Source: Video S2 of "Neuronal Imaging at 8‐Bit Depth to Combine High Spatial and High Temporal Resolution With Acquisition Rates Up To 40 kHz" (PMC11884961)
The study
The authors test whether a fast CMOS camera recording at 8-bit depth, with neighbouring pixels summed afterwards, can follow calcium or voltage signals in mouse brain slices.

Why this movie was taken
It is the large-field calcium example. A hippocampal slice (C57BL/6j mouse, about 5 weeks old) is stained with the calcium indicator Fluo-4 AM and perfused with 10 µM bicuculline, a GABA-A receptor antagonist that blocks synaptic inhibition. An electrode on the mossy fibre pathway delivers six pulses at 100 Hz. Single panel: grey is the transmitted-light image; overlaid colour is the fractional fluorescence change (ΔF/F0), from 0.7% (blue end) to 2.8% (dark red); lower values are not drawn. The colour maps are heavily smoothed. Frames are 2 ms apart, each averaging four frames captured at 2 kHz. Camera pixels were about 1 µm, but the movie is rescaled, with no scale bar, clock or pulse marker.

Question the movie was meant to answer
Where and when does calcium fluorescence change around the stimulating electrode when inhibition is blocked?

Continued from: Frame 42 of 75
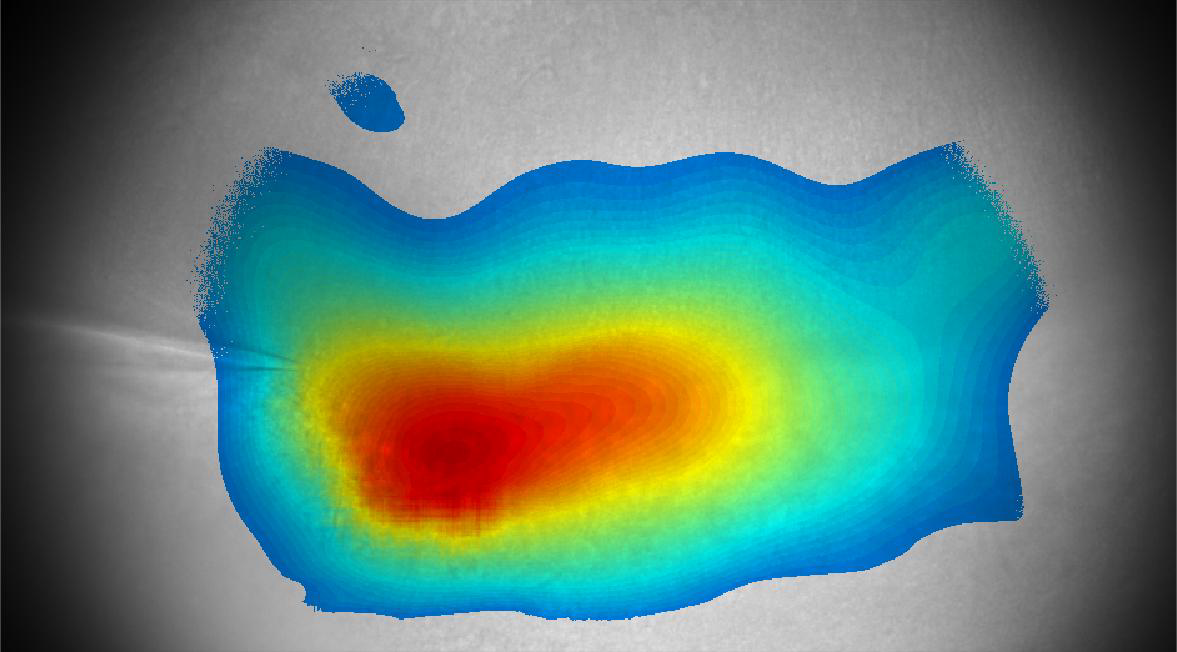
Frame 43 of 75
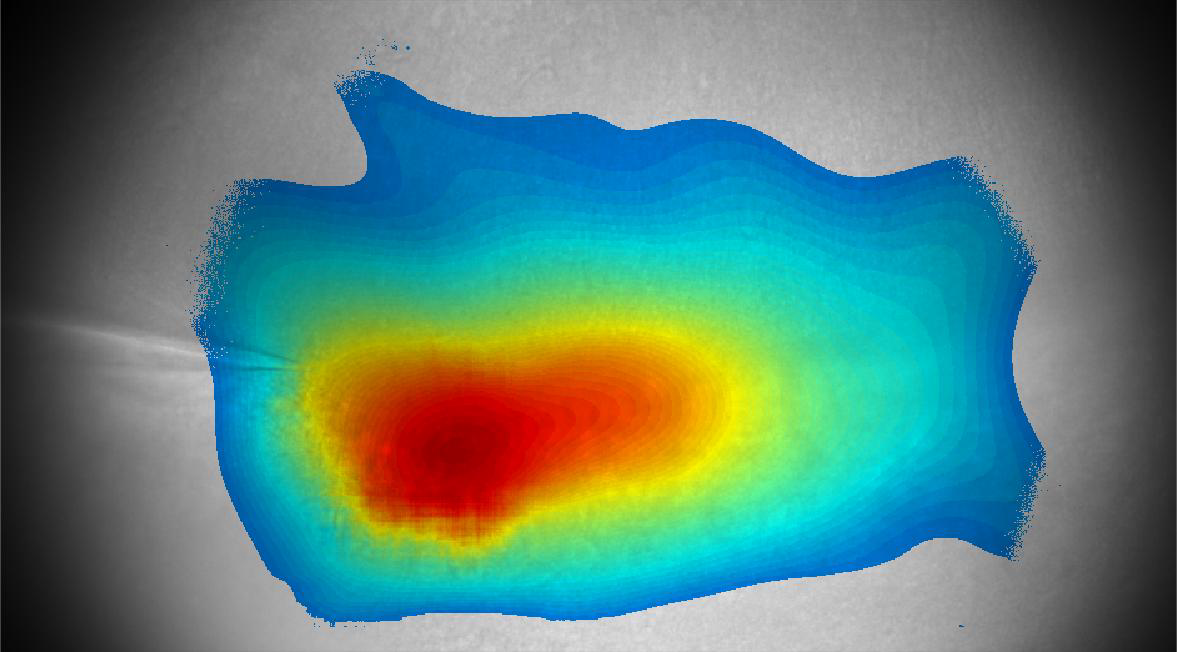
Calcium in the core takes a small further step, now at the latest moment the sixth pulse could arrive if the train evoked the response seen at 34 ms. The Fluo-4 core broadens and rises to just under 2.6%, its highest so far, without moving, while the strong band downstream holds. The gain is barely larger than frame-to-frame noise, but it comes 10 ms after the rise at 74 ms, itself 10 ms after one at 64 ms, so the last pulse adding calcium is the likeliest reading. The core is still below the top of the displayed range, so a further rise would be visible.

The near flank changes most: its notch fills and the isolated patch joins the main territory as a broad, weak response. Delayed excitation of neighbouring cells or dendrites is possible with GABA-A inhibition blocked, but this margin has repeatedly appeared and vanished within 2 ms. Only persistence would support recruitment. From here, directly evoked entry should stop adding calcium, making any sustained rise more informative about recurrent firing.

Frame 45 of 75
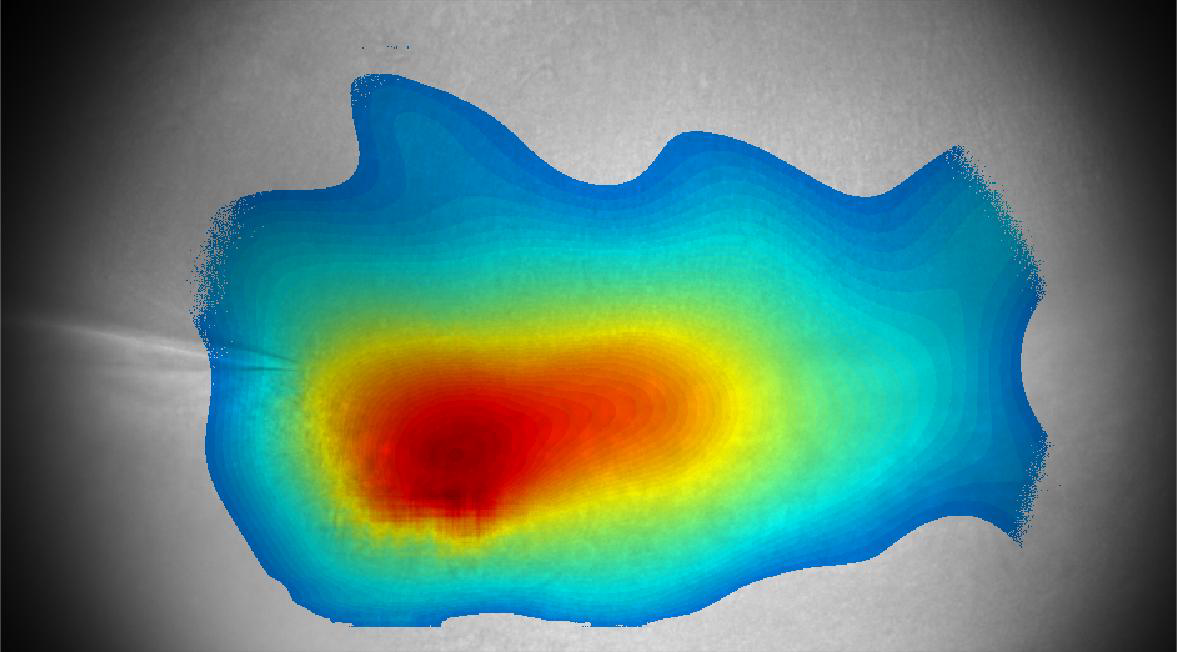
Calcium in the active pathway is at its highest level so far, even though, by the earlier timing argument, the sixth pulse was delivered at least 4 ms ago. The Fluo-4 core keeps the small gain it made at 84 ms, at about 2.6%, without moving, and the strong downstream band holds. That the gain has lasted makes it more likely to be calcium from the last pulse than noise. A peak outlasting the pulses needs no continued firing: synaptic responses to the last pulse and the dye's own binding kinetics lag by milliseconds, and clearance is slower still.

The broad near-flank response did not persist. It broke up within 2 ms, then returned with a different outline, so it fails the test I set for delayed recruitment. The intense strip at the core's edge has reappeared where it was before. Its disappearance was therefore weak evidence of an artefact; a fixed local feature of tissue or processing is likelier than random noise, but the streaky map cannot show that it is a cell group.

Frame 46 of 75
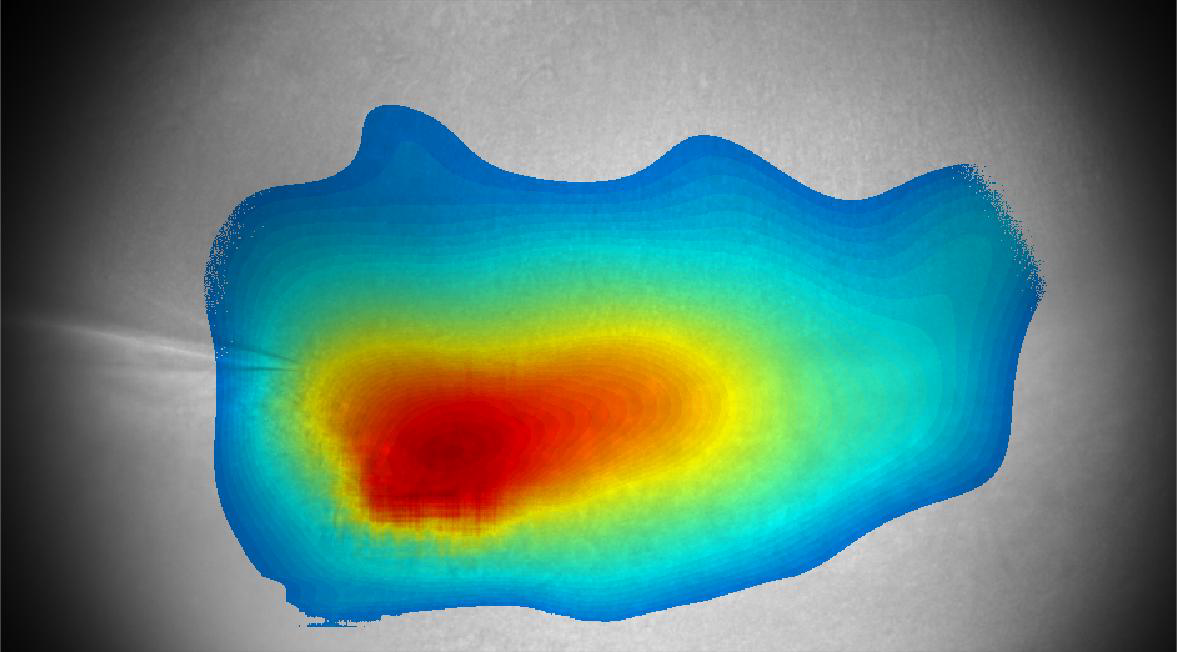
Calcium in the active pathway is still on its plateau, with no sign that firing is continuing to build at least 6 ms after the last pulse by the earlier timing argument. The Fluo-4 core stays near the top of the range without moving, and the strong downstream band weakens very slightly.

The weakly responding territory draws in on several sides at once, most at one far corner. Earlier margins mostly advanced in one place and retreated in another, so this could be the first hint that weakly loaded axons and cells are clearing calcium. Clearance should barely show in 2 ms, however, and a tiny drop common to the whole image would shift every near-threshold margin too. Only continued contraction would separate these.

The intense zone at the core's edge has stretched toward the electrode side and become square-cornered. That weakens my reading of a fixed tissue feature and favours processing over a group of cells.

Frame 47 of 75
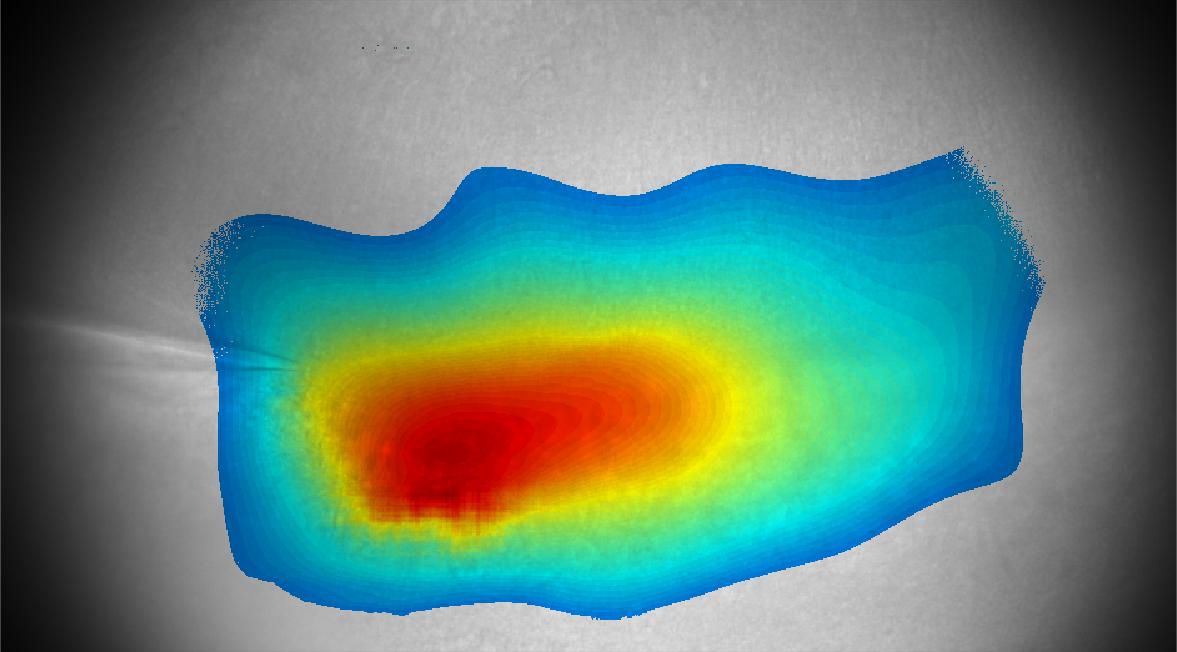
Calcium in the active pathway is still on its plateau at least 8 ms after the last pulse, by the earlier timing argument. The Fluo-4 peak stays near the top of the range in the same place. The most intense zone shrinks on the electrode side while the downstream band strengthens, reversing its slight weakening over recent frames. Late uptake in CA3 cells farther along is conceivable, but the same seesaw has come and gone within 2 ms before, so only a lasting downstream gain would support recurrent firing.

The general contraction seen last frame does not continue. The near-flank lobe collapses, but weak responses move outward beside the pipette and slightly at one far corner. That weakens my suggestion that weakly loaded axons and cells were starting to clear calcium, and fits noise near 0.7%.

The square corner of the intense zone also fades within one frame, further favouring processing over a cell group. Neither clearance nor self-sustained discharge is yet evident.

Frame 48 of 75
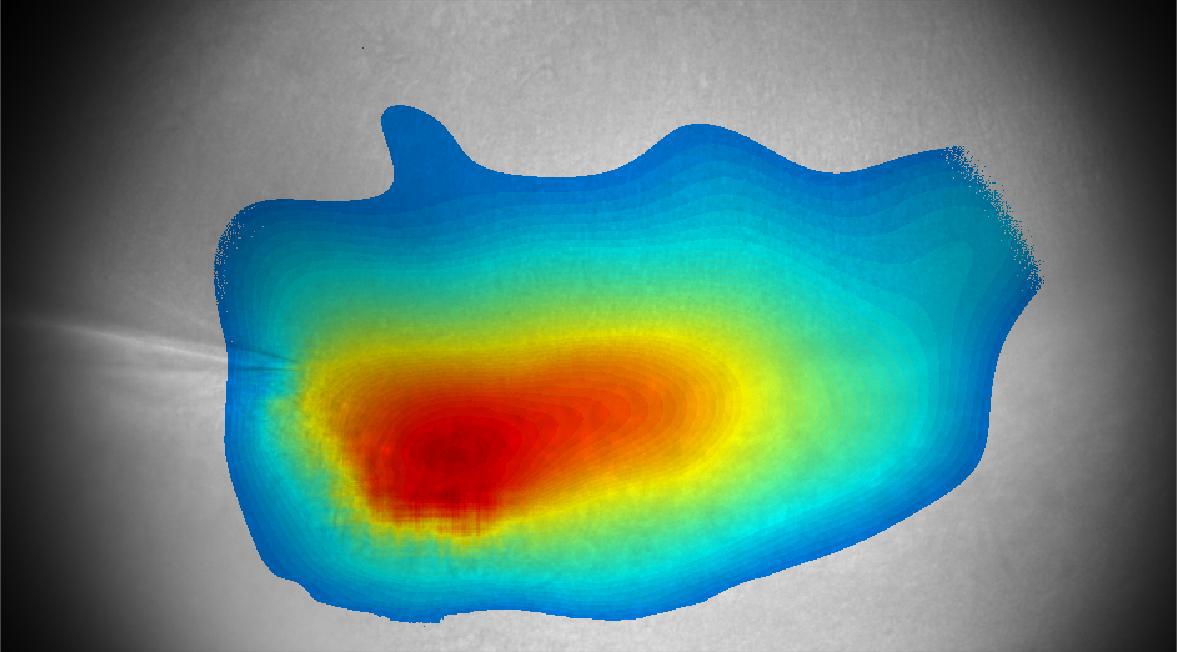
Calcium in the active pathway is close to its plateau at least 10 ms, one full pulse interval, after the last pulse by the earlier timing argument. The Fluo-4 core stays in the same place but has edged down for three frames, from about 2.6% to 2.5%, while the strong downstream band weakens slightly. The downstream gain in the last frame therefore did not last, so it gives no support for recurrent CA3 firing. With no further rise, the likeliest state is calcium already loaded into boutons and cells beginning to be cleared slowly, although low-level firing that nearly balances clearance would look the same.

Weak responses pull back at one far corner, together with the downstream weakening. This could be an early decline in distant, weakly loaded axons and cells, but it must continue to count. Meanwhile the near-flank lobe, which had collapsed, returns as a narrow projection; such reversals within 2 ms again fit noise near 0.7%, not cells firing and falling silent.

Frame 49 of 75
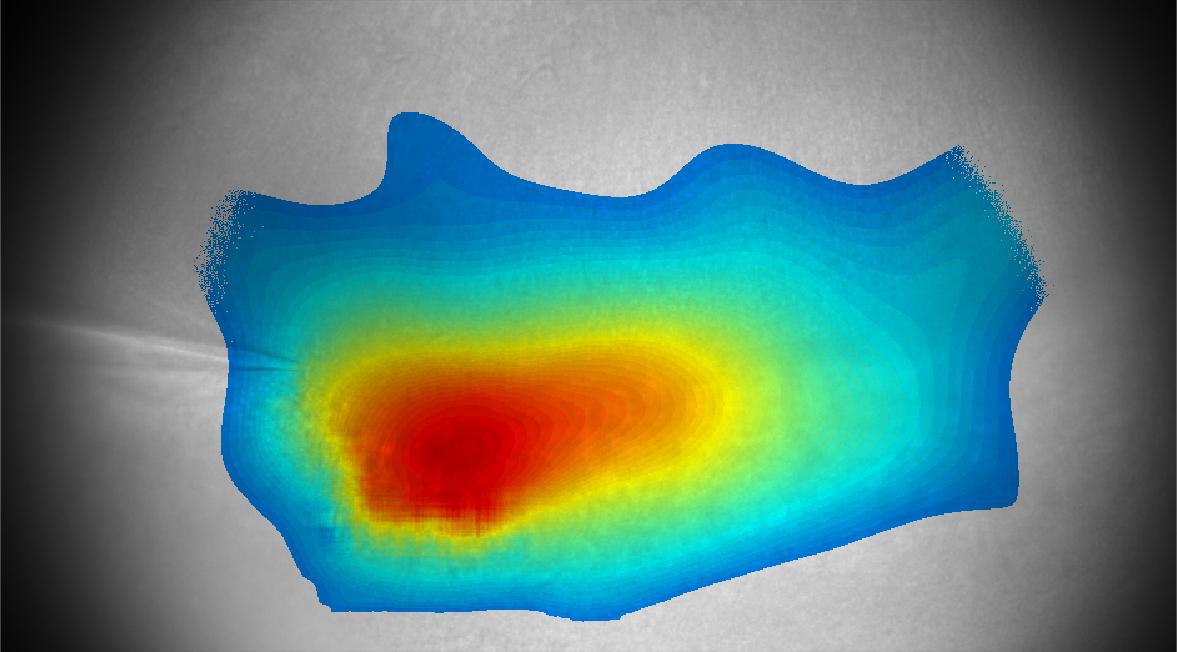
Calcium in the most active stretch is probably starting to fall, at least 12 ms after the last pulse by the earlier timing argument. The Fluo-4 peak stays in place, but the strongest zone around it shrinks, mainly on the electrode side, and the downstream band weakens for a second frame running. Core and band usually seesawed before; a joint dip is what clearance by pumps, exchangers and buffers would produce once entry slows. The core has now slipped for four frames, by about 0.1 percentage points, slightly more than its earlier flicker. It gives no support for a growing CA3 discharge.

The weak margins do not follow. The far corner that had pulled back now extends outward again, failing the test I set for decline in distant axons and cells. Weak responses also spread beside the pipette, but as a speckled fringe over dim tissue, while parts of the flank retreat. These opposing shifts again fit noise near 0.7%.

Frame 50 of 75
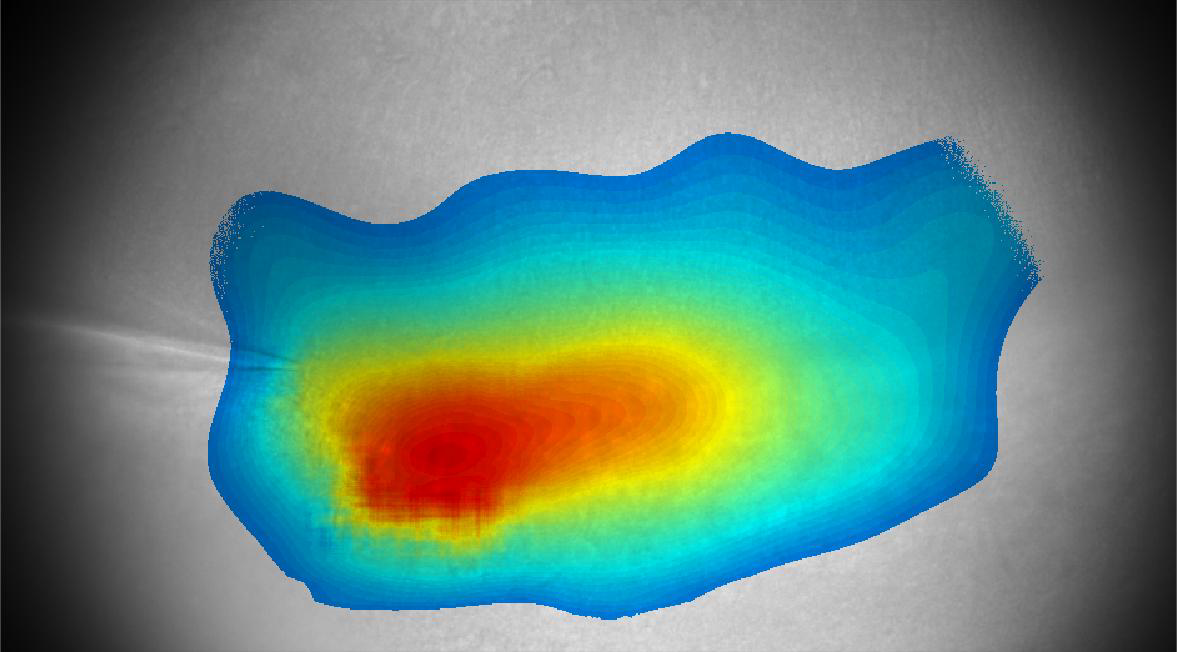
Calcium at the core continues to ease, at least 14 ms after the last pulse by the earlier timing argument. The Fluo-4 peak slips again, for the fifth frame in a row, and its most intense zone contracts; the total loss, about 0.15 percentage points from 2.6%, now exceeds the earlier flicker. That is what pumps, exchangers and buffers would produce if spikes no longer replenish the calcium. The downstream band holds over this step but keeps the loss it made in the last frame, so the joint decline I suggested is still plausible, though cells farther along may be clearing later.

The near-flank lobe disappears while the flank beside it fills in, and the far lower corner retreats as tissue below the pipette crosses threshold. These opposing shifts within 2 ms again argue for noise near 0.7%. Clearance is therefore evident at the core but not yet at the margins, and no growing CA3 discharge is visible.

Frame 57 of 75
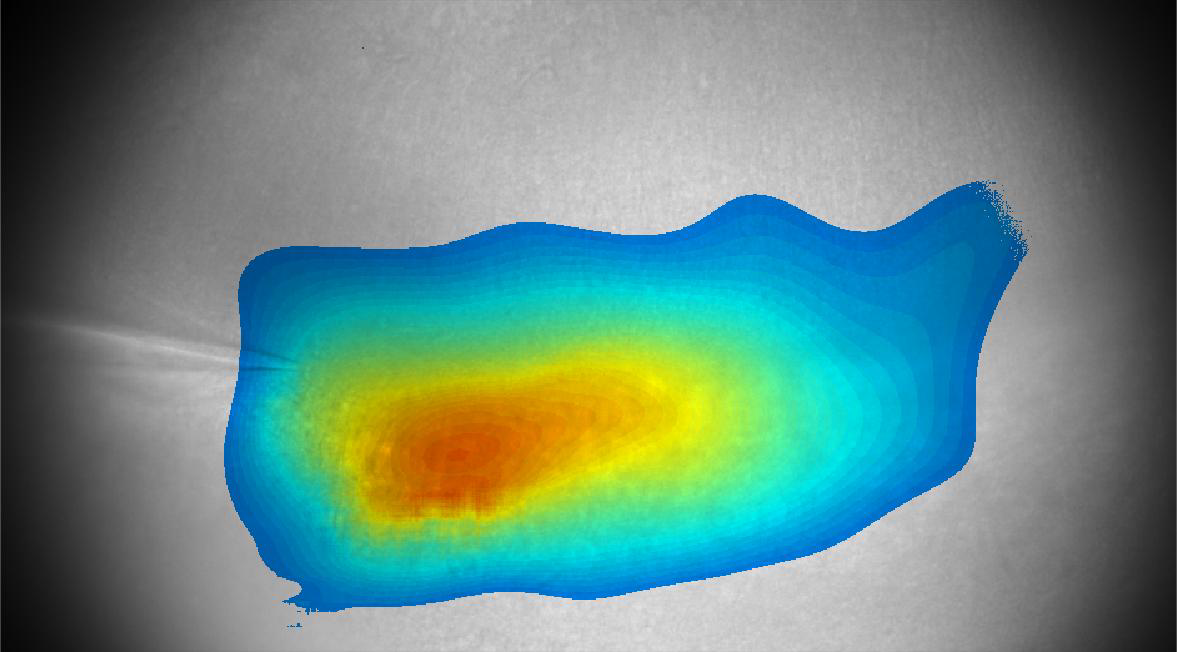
Calcium clearance now outpaces entry along the active pathway, so the plateau has ended at least 28 ms after the last pulse by the earlier timing argument. Over 14 ms the Fluo-4 peak falls from about 2.4% to roughly 2.1%, without clearly moving. A small rebound interrupts the fall, which is clearest in the last 4 ms. The downstream band now weakens as well, settling the doubt I raised last time: the two regions decline together.

Pumps, exchangers and buffers are probably lowering calcium in boutons and cells as firing subsides. Core, downstream band and far tissue each lose a similar fraction, roughly 10-15%, so the core loses most in absolute terms, which argues against a uniform baseline drop. Even with GABA-A inhibition blocked, no self-sustained CA3 discharge is holding calcium up, though weaker firing could continue.

A weak patch above the territory joins it briefly, then thins and vanishes within a few milliseconds, so it is probably noise near 0.7%. The outer margins draw in overall.

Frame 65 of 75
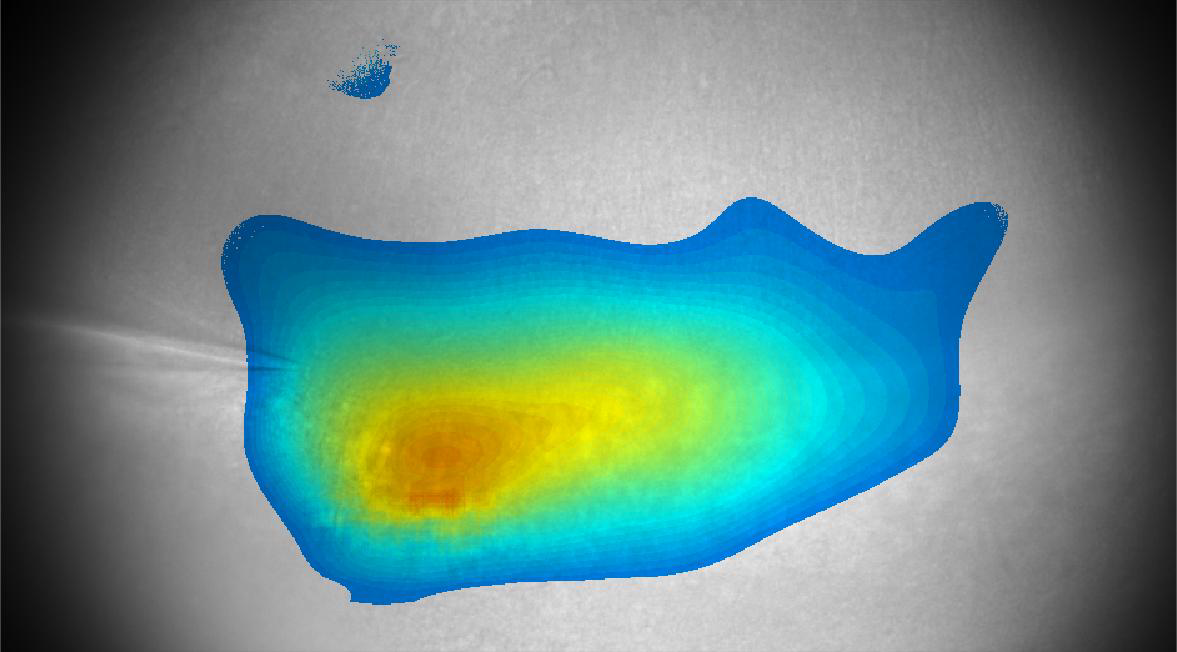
Cells along the active pathway keep clearing calcium, now at least 44 ms after the last pulse by the earlier timing argument. Over 16 ms the Fluo-4 peak falls from about 2.1% to roughly 2.0%. It holds nearly steady for the first 6 ms, then drops, so the decline is uneven but sustained. The downstream band fades too, despite a small rebound in the last 2 ms, and the strongest response contracts slightly back toward the electrode.

That retreat need not mean that cells farther along stop being driven sooner: core, downstream band and far tissue again lose nearly the same fraction, about 8-10%, and a common decay rate pulls weaker regions below each level first. The slow fall fits pumps, exchangers and buffers restoring calcium, with dye binding prolonging the signal; sparse late firing could slow it further. Neither a second wave nor a sustained CA3 discharge appears.

The far extension thins and shortens, though its neck fluctuates. A detached patch above the territory comes, vanishes and returns, more consistent with threshold noise than recruitment.

